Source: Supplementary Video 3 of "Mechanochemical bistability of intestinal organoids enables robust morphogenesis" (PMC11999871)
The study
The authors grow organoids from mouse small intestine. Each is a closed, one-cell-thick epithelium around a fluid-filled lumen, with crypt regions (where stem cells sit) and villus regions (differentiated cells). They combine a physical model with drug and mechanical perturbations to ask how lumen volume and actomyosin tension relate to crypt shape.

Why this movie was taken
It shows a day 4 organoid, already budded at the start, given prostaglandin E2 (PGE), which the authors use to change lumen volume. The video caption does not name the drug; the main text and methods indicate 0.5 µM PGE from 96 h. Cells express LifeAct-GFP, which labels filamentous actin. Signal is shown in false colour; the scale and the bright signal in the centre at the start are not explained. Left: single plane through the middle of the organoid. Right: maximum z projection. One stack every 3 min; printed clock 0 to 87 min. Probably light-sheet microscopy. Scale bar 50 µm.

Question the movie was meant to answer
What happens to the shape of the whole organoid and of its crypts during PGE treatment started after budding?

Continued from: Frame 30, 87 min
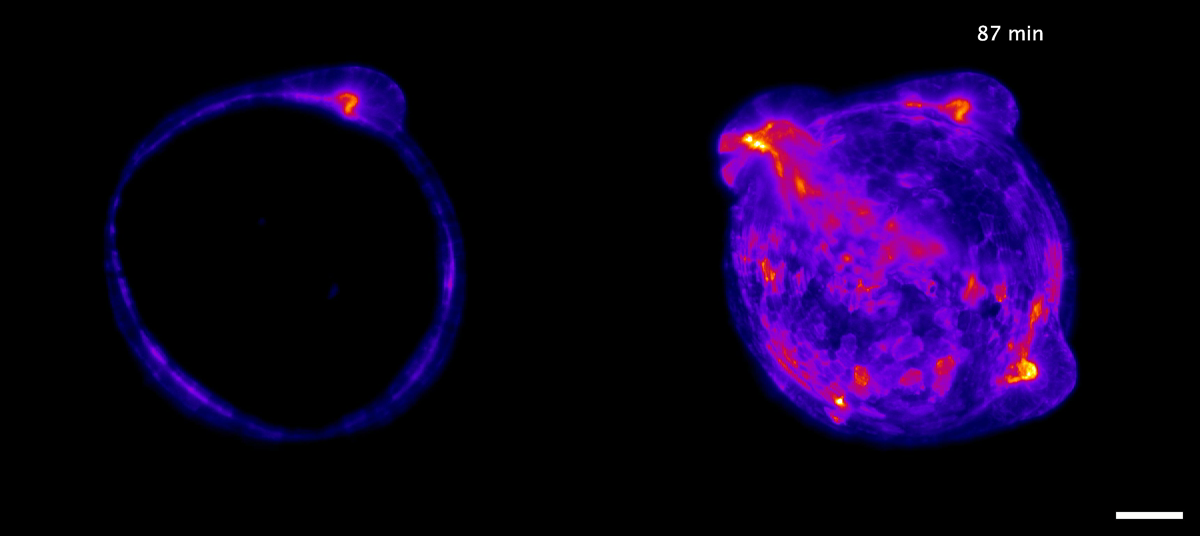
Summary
A closed epithelium sets this organoid's shape by balancing luminal fluid pressure against cell elasticity and actomyosin tension. PGE2 probably drives secretion through cAMP and CFTR, as in other intestinal organoids (PMC5101536, PMC10423710), although this was not measured here. From 0 to 30 min the body inflates, slowly for 3 min, fastest from about 3 to 15 min and then more gently, and the midplane lumen widens from about 80 to 254 µm. The villus-like cells make room by flattening, thinning the wall from about 45 to 12 µm, and to about 8 µm on one flank. Luminal GFP fades, at first as dilution predicts and later more steeply. The organoid shrinks modestly between 30 and 39 min, refills to its earlier peak by 60 min, then collapses sharply between 63 and 69 min to about 180 µm, losing perhaps 60% of its volume if spherical. The cells regain height as stretch is released, and the thinnest flank becomes ragged, suggesting a leak. It looks continuous by 75 to 78 min, and the lumen refills to nearly its earlier size by 87 min. The three large crypts survive throughout, though one is partly absorbed at its base.

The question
The whole organoid changes from a small, thick-walled, budded form into a large, thin-walled, nearly spherical body, with interruptions. No large crypt is erased, but they respond differently (compare 0, 9, 21, 60 and 87 min). The midplane crypt keeps its thick cap and narrow cavity and barely shortens, from about 35 to 28 µm beyond the body at 60 min. The lower crypt shortens from about 48 to 32 µm as the body expands around it. The upper crypt opens widely at its base: it swells into a bulb by 6 to 9 min, then merges with the body, falling from about 64 to 37 µm while its cap persists. All three stand out more after the collapse, but the upper and lower ones do not regain their starting height. The movie answers clearly for this organoid over 87 min; for the treatment in general, only partly. It shows one organoid, without a vehicle control or a pre-treatment period. It measures neither pressure nor tension, so it cannot say what stabilises the crypts or whether longer inflation would open them.

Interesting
First, the organoid fills and releases repeatedly, with the same flank thinning before each retraction. This could be a pressure-relief cycle at a weak site that reseals. I am confident about the volume changes, and fairly confident about a leak at 63 to 69 min because another PGE2-treated organoid from the same study, labelled for myosin, visibly splits open and closes again by 98 min. For the smaller retraction after 30 min a leak is only possible. Fluorescent dextran in the medium or lumen, with a membrane or junction marker, would test it.

Second, the crypts resist the same inflation unequally. The one with the widest channel at the start dilates most, while the narrow-necked midplane crypt hardly changes. A small pocket in the lower wall shrinks to a bright actin spot by 21 min and draws out into a channel again at 69 min, so it was compressed, not lost. Neck width or maturity may set resistance. Confidence is moderate for the shapes, low for the cause. Inflating organoids at successive budding stages, with crypt and myosin reporters, would test this.

Third, apical LifeAct forms a patchwork among villus-like cells, with streaks converging on one crypt's base. Cells may differ in actin content or stiffness, and strain may concentrate beside crypts. The pattern is clear, its mechanical meaning uncertain. Cell tracking, laser ablation and cell-type markers would test it.

